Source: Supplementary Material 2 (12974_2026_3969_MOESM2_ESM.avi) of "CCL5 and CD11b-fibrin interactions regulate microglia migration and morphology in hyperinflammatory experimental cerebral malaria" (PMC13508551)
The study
The authors infect IL-10-deficient mice with Plasmodium chabaudi, which gives a hyperinflammatory disease with brain pathology, and study microglia, blood leukocytes and fibrin(ogen) in and around cerebral vessels.

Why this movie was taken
To look at microglia and fibrinogen in the living brain. The mouse is an anaesthetised IL-10 KO CX3CR1-GFP CCR2-RFP reporter, 7 days after infection, given Alexa Fluor 647-fibrinogen intravenously 48 and 24 h before imaging. Two-photon imaging of the superficial cortex through a thinned skull. Green: CX3CR1-GFP (microglia). Red: Alexa 647-fibrinogen; the mice also carry CCR2-RFP (monocytes and some T cells), and whether that channel is included here is not stated. Red and green overlap appears yellow. Single small cropped panel, 236 frames. The printed clock runs 00:00 to 11:35, probably min:s (about 3 s per frame; the methods state 3 ms). No scale bar is visible in the frames supplied.

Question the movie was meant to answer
Where is the labelled fibrinogen relative to the microglial cell, and do its position or amount, or the cell's shape, change over time?

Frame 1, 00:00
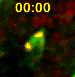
The system is the wall between blood and brain, and the macrophages that line it. Fibrinogen, the clotting protein made by the liver, normally stays in plasma. Without IL-10 to restrain the response to *P. chabaudi*, this mouse is probably hyperinflamed at day 7. In earlier work on this model, reactive microglia gathered at vessels and 89% of them overlapped fluorescent fibrin(ogen), against 27% in uninfected mice (PMC10636186). In other neuroinflammatory models, fibrin engages microglial CD11b/CD18. The movie asks whether tracer injected one and two days earlier sits at this cell, and whether it or the cell changes over minutes.

One CX3CR1-GFP cell shows a compact body about 12 µm long, a faint extension and few resolvable processes. A companion wide-field movie from this study shows the same cell wedged where a side branch leaves a larger vessel, so the diffuse GFP-poor signal on two sides of it is mostly vessel lumen, not leaked tracer. The cell is presumably a vessel-associated microglia, though a perivascular macrophage is a serious alternative: these also express CX3CR1 and take up injected tracers (PMC7154594). Two concentrated foci of probable fibrinogen overlap its GFP, at opposite ends. They could be engulfed material, surface fibrin or autofluorescent lysosomes. A larger GFP-poor body in the lumen nearby is probably a CCR2-RFP leukocyte.

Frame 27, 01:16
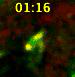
The microglia holds both probable fibrinogen foci in place over this first minute or so, with no sign of uptake, release or transport. They sit at the two ends of the brightest GFP region. Their brightness and the balance between the two signals dip and recover from one frame to the next, too fast and reversible for net gain or degradation of protein. Detection noise or slight tissue movement is more likely.

The lumen beside the cell is less still. A GFP-poor body about 10 µm across lies in the larger vessel, just beyond the focus nearest the branch point, and slides a few micrometres along the vessel away from it while dimming. Its size and slow movement fit an adherent CCR2-RFP leukocyte; such rolling and adherent cells increase in this model (PMC10636186). Cell and foci thus behave differently: the leukocyte carries little GFP and creeps, whereas the foci overlap GFP and stay put. That argues against the foci being passing leukocytes, and fits surface-bound fibrin, lysosomal cargo or stable autofluorescence. The fainter GFP extension persists with no clear growth or retraction, though small process movements could go unresolved here.

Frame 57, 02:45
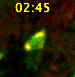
The microglia keeps its two strong foci at the same ends of its GFP-bright region, so there is still no evidence of uptake, release or transport. My count of two was incomplete: a weaker third deposit lies along the cell's flank, at the base of the faint extension. It carries more than twice the tracer-channel signal of the lumen beside it almost all the time since the start, so its apparent fading and return is noise on a dim object, not material coming and going.

The GFP-filled region between the foci looks fuller at 02:45, but within the scatter already seen, so I would not call it swelling. This middle has only about half the tracer-to-GFP ratio of the foci, which argues against simple GFP bleed-through and suggests localised material. However, the foci are also bright in the GFP channel, so broad-spectrum autofluorescence, such as lipofuscin in lysosomes, remains an alternative to fibrinogen cargo.

The GFP-poor leukocyte that lay beside the cell has moved several micrometres further along the larger vessel and faded to the level of the surrounding lumen. The foci did not change as it left.

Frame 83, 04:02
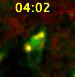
The microglia still holds its two strong foci at the same ends of its body, with the same spacing of about 10 µm, so four minutes have passed without visible uptake, release or transport. In other cells, individual lysosomes often travel micrometres within seconds to minutes. If these foci are engulfed fibrinogen, it is therefore probably in large or clustered, slow-moving compartments; phagosomes up to about 7 µm have been described for microglia (PMC10636186). Fibrin stuck to the surface would look equally still.

The larger focus alternates between elongated and compact, and the weak flank deposit and the faint GFP tip beyond the larger focus also flicker. These changes reverse within seconds and in place, so they show neither remodelling of protein nor retraction and regrowth of a process.

In the larger vessel, a second GFP-poor body becomes distinct from about 03:15, roughly 17 µm from the band-shaped focus and on the opposite side from the first. It is probably another CCR2-RFP leukocyte in the lumen, though it is still faint.

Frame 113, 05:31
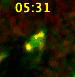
The microglia still keeps its cargo or coating in place: by five and a half minutes both strong foci hold their spacing, and I see no uptake, release or spread. The larger focus repeatedly resolves as a band along one margin of the GFP-filled region, about 7 µm long and sometimes lobed. It may be several adjoining deposits or compartments, although its outline fluctuates from frame to frame.

The band's outer edge sometimes carries relatively more of the probable fibrinogen signal than GFP. That could mean protein on the cell surface, but slight offset between channels or noise could do the same. Marginal position alone cannot separate surface fibrin from lysosomes, which can be crowded beside the nucleus in a small cell body.

The GFP-poor body in the larger vessel advances about 5 µm along the lumen toward the branch point, at roughly 2–3 µm per minute, and becomes more distinct. It is now about 13 µm from the band. A steady creep like this fits an adherent leukocyte crawling on the vessel wall, not tracer leaking into tissue, and the dark parenchyma on the cell's other side shows no build-up.

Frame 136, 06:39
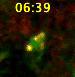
The microglia still holds its probable fibrinogen in the same places, so more than six and a half minutes have passed without visible uptake, release or transport. The marginal band weakens and breaks into specks around 05:55, is whole again by 06:07, then ends dimmer and split into two lobes. The earlier loss reversed within about 12 seconds, so I would not read the latest one as digestion or shedding; lysosomal breakdown of protein generally takes far longer.

The focus at the opposite end keeps its brightness at 05:55 but dims together with the band at 06:39. A loss shared by both ends and by GFP points to a momentary drop in detection or focus across the cell, while the 05:55 dip is local and could be noise. Neither tells us that the deposits lie at different depths.

The GFP-poor body in the vessel becomes clearer and creeps on, to about 12 µm from the band. It stays compact and roughly leukocyte-sized, so it is more likely a crawling CCR2-RFP cell than leaked fibrinogen, which would spread. The microglia sends no visible process toward it.

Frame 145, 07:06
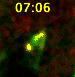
The microglia regains the full marginal band within about 15 seconds, so the dim, split band at 06:39 was neither digestion nor shedding. By 06:54 the band is bright and continuous, and the opposite focus recovers with it in the same place, as expected if the material stays put while detection or focus shifts slightly.

The band's signal balance swings slightly from relatively more probable fibrinogen at 06:54 to relatively more GFP by 07:06. Protein could hardly be lost and replaced that fast, and the swing weakens my earlier hint that a fibrinogen-rich outer edge means surface coating. It is also too small and brief to say whether one autofluorescent source makes both signals.

The fine GFP tip beyond the band shows from 06:48 and fades again in place, so it gives no evidence of process growth. In the larger vessel the GFP-poor body flickers from frame to frame but keeps its slow advance, which marks it as a crawling cell more than plasma tracer or leakage.

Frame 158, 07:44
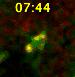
The microglia still holds both main deposits and its weaker flank deposit in place, again with no visible uptake, release or transport. The marginal band looks less uniform along its length. Its outer end, farthest from the opposite focus, carries relatively more probable fibrinogen at 07:12 and slightly more at 07:32, while both signals cover the band at 07:18 and two mixed lobes return by 07:44. The frame-to-frame scatter is as large as the difference, so this is at most a modest excess at one end, perhaps a deposit beside GFP-rich cytoplasm, and not a fixed boundary.

At 07:38 the flank deposit looks drawn out along the cell's edge, and at 07:44 the GFP tip beyond the band brightens where it has appeared before. Neither is a new deposit or process outgrowth.

The GFP-poor body in the vessel continues to gain signal and inch along the lumen past the microglia. An adherent leukocyte moving this slowly would be close to arrest: patrolling monocytes in other venules crawl at about 9–17 µm per minute (PMC5742122).

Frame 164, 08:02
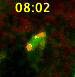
The microglia still keeps its two main deposits at opposite ends of the GFP-filled body, so by eight minutes there is no visible uptake, release or transport. At 07:47 and again at 08:02, the deposits look richer in probable fibrinogen, with stronger overlap in between. At 08:02 this comes mainly from a brief fall in GFP signal and not from extra tracer, so it does not show fibrinogen arriving. Two separate sites shifting together within seconds point instead to a change in detection or focus.

The marginal band's inner end carries strong signal in both channels at 07:56, when its outer end is dim. I therefore withdraw the idea that the inner end is mainly GFP cytoplasm. At 08:02 the outer end is much richer in probable fibrinogen than the inner end. The two ends differ modestly on average and strongly in single frames, so adjoining deposits or compartments are possible but not resolved.

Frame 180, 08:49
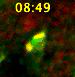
The microglia keeps both main deposits in place through 08:49, so there is still no visible uptake, release or transport. Their excess of probable fibrinogen signal at 08:02 gives way to strong GFP overlap by 08:11, which supports a detection or focus fluctuation over protein turnover. At 08:40 the band's inner end carries less tracer signal, but the band as a whole does not dim.

At 08:49 everything brightens at once: both deposits, the GFP body and tip, a separate GFP process nearby and the vessel lumen rise by roughly 20–50% in this one frame. No biological process would do that across separate cells and plasma within three seconds, so it is an imaging effect and says nothing about process growth or new fibrinogen.

A slower trend is now apparent. The compact focus has kept its tracer signal while GFP has declined, lifting its tracer-to-GFP ratio from about 0.86 at the start to about 0.94. Bleaching of GFP or slight focus drift could cause this; added fibrinogen is not needed. The GFP-poor body in the vessel has crept to about 10 µm from the band, probably a crawling CCR2-RFP leukocyte.

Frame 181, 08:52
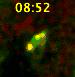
The microglia keeps both deposits in place over these three seconds, with no visible uptake or release. The marginal band goes from nearly continuous to two lobes joined by a dimmer bridge, while the opposite focus stays compact and bright. Protein could hardly be remodelled that fast, and the whole field has just returned from the brief brightening at 08:49, so the split shows no change in the deposit. The GFP tip beyond the outer lobe is still in its usual place.

In the vessel, the GFP-poor body looks like a dimmer, bent strip reaching away from the microglia. Even a fast-crawling leukocyte usually covers only a micrometre or less in three seconds, so this outline is mostly noise on a dim cell. Its position still fits the slow advance seen over the last few minutes, so I keep the reading of an adherent CCR2-RFP leukocyte; one elongated frame shows neither a vessel branch nor leakage.

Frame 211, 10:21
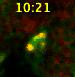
The microglia keeps its two main deposits in place past ten minutes, again without visible uptake, release or transport. The compact focus dims in both signals at 09:37, with a milder GFP dip in the band, and both recover by 10:21, as a brief loss of focus or detection would cause. The marginal band's outer end carries clearly more probable fibrinogen at 10:21, only slightly more at 09:22 and 09:52, and less at 10:06. Averaged over this period the excess is about 10%, so the two ends may differ a little in content, but single frames should not be read further.

At 09:52 the GFP-filled body looks oval, with the deposits around its edge. The tracer-poor middle could be the nucleus, which GFP also fills, with lysosomes or surface fibrin around it. The compact flank spot at 10:21 is the same third deposit, not new cargo.

The GFP-poor body in the vessel stays compact, about 9 µm across, and reaches its closest approach, roughly 10 µm centre to centre from the band. It has advanced about 11 µm since 03:15–03:50, averaging 1.5–2 µm per minute. It does not spread, so it shows no leakage, and the microglia does not visibly respond.

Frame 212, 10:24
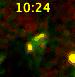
A probable leukocyte arrives beside the microglia: a very bright, double-positive round body appears within one three-second interval, where the far wall of the side branch runs along the edge of the field. Nothing bright was there at 10:21. It is about 8 µm across as far as the field shows it, the size of a blood leukocyte, and its edges are as soft as those of the deposits. Inflammatory monocytes can carry both CX3CR1-GFP and CCR2-RFP, so a monocyte carried in by flow is a good candidate; tracer-laden debris is another, and one frame cannot show whether it has stopped.

The microglia keeps both main deposits in place, with no visible uptake, release or shape change beyond the usual flicker. The marginal band becomes a thin, continuous strip with its two ends nearly matched, so the strong excess of probable fibrinogen at its outer end at 10:21 was momentary. The flank deposit loses some GFP and keeps a weak tracer signal. Such opposite shifts within one cell are too fast for protein turnover, so local noise is more likely.

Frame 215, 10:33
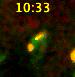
The newly arrived double-positive body stays at the wall of the side branch through 10:33, which argues for adhesion: freely flowing blood cells would usually pass within one frame. It is not quite still. It shifts by about 1–2 µm along the branch toward the larger vessel over these nine seconds, while the microglia's deposits do not move with it, and its signal balance leans toward the tracer and RFP channel. A monocyte settling after arrest would behave like this, since inflammatory monocytes can carry both reporters; lodged tracer-laden debris could too.

The microglia keeps both main deposits in place, again with no visible uptake or release. The marginal band broadens and pales at 10:27 as the GFP-filled body looks fuller, and by 10:33 it is narrow again, so a momentary focus or detection change is likelier than lost cargo. The opposite focus looks richer in probable fibrinogen at 10:33, mainly because its GFP dips. The microglia does not visibly respond to the new cell.

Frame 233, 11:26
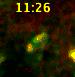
The microglia ends this near-minute with both main deposits still at opposite ends of its body, so past eleven minutes there is no visible uptake, release or transport. Both are dimmer at 11:26, along with the GFP body, but the marginal band was bright and continuous at 11:08 and the dimming at 09:37 reversed, so I would not read this as digestion. The double-positive body stays bright, though saturation could hide dimming there. At 11:00 the GFP-filled body looks like a broad oval, then narrows again, within its usual scatter.

The double-positive body has now held at the branch wall for about a minute. After settling some 2 µm toward the larger vessel in its first 15 seconds or so, it has barely moved, which fits firm arrest of a monocyte better than rolling or crawling; lodged tracer-laden debris remains possible. In the larger vessel, the slower GFP-poor leukocyte has stayed compact near its closest position, with about twice the signal that this stretch of lumen had at the start. The microglia sends no visible process toward either cell.

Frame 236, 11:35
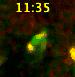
The microglia ends the movie as it began, with both main deposits at opposite ends of its GFP-filled body and the weaker one on its flank. The dimming at 11:26 was not digestion: the band is bright again by 11:29 and the opposite focus by 11:35. The band looks richer in GFP at 11:35, although its outer end still carries relatively more probable fibrinogen than its inner end. The cell has not lastingly rounded up, retracted or spread. The double-positive body stays at the branch wall and the GFP-poor leukocyte in the larger vessel; neither draws a visible process.

Over eleven and a half minutes, then, position holds, with only about 1 µm of shared drift. The two main deposits keep their tracer signal within about 7%, while GFP falls by about 15%, through bleaching or focus drift. Because the two signals part, a single autofluorescent source becomes less likely. If this is tracer, the cell probably acquired it before imaging, in the day or two since injection. Stability cannot separate lysosomal cargo from surface fibrin; depth sections, a lysosomal marker and a tracer-free control would help.

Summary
Microglia can bind or engulf fibrinogen at the vessel wall. In infected IL-10-deficient mice, earlier work found them reactive, gathered at vessels and often overlapping fibrin(ogen) (PMC10636186), while inflammatory leukocytes stayed inside the vessels (PMC5987620).

The movie shows one CX3CR1-GFP cell, presumably a vessel-associated microglia, wedged where a side branch leaves a larger vessel, as a companion movie of the same field makes clear. It has a compact body, a faint extension, probable fibrinogen at both ends and a weaker deposit on its flank. All three keep their places from 00:00 to 11:35, with about 1 µm of shared drift. Dips at 05:55, 06:39, 09:37 and 11:26 reverse within seconds, and the whole field brightens for one frame at 08:49; none is protein turnover. Meanwhile the blood moves. A GFP-poor body beside the cell slides off and fades by about 02:45. Another becomes distinct by 03:15 and creeps about 11 µm along the larger vessel, to roughly 10 µm from the cell. A bright double-positive body appears at the branch wall at 10:24 and stays. The microglia responds visibly to none of them, and probably acquired its material before imaging.

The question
The movie answers this largely for position and change. The probable fibrinogen lies at opposite margins of the GFP-filled body, with a weaker flank deposit, and no uptake, release or transport is visible. The two main deposits keep their tracer-channel signal within about 7%, although the brightest points are clipped. GFP falls by about 15%, through bleaching or focus drift, so the later rise in tracer-to-GFP ratio is not added fibrinogen. The cell shows no lasting change in shape, though fine-process movement could go unresolved. The movie cannot show whether the material is inside the cell or on its surface. Immobility and GFP overlap make a passing CCR2-RFP cell unlikely; autofluorescence is less likely but not excluded.

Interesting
First, the GFP-poor body in the larger vessel, followed from 03:15 to 11:35, slows from 2–3 to about 1 µm per minute. Its size, about 9 µm, and steady path suggest an adherent CCR2-RFP leukocyte crawling along the lumen. I am fairly confident of the movement, less of the identity. A companion movie shows brighter RFP-type cells taking the same route. Separate RFP and 647 channels with a vessel dye would settle it.

Second, the double-positive body from 10:24 to 11:35 shifts about 2 µm in its first 15 seconds, then holds. It could be a monocyte arresting, since some carry both reporters, or lodged tracer-laden debris. Its persistence is clear, its identity unknown. A wider field and longer tracking would help.

Third, the deposits surround a tracer-poor, GFP-filled middle, seen at 05:31 and 09:52. This could be lysosomal cargo around the nucleus, or surface fibrin, and the cell itself could be a perivascular macrophage, which also takes up injected tracers (PMC7154594). Confidence is good for the arrangement, low for compartment and cell type. Depth sections with P2RY12, CD206 and LAMP1, and a tracer-free infected control, would test it.

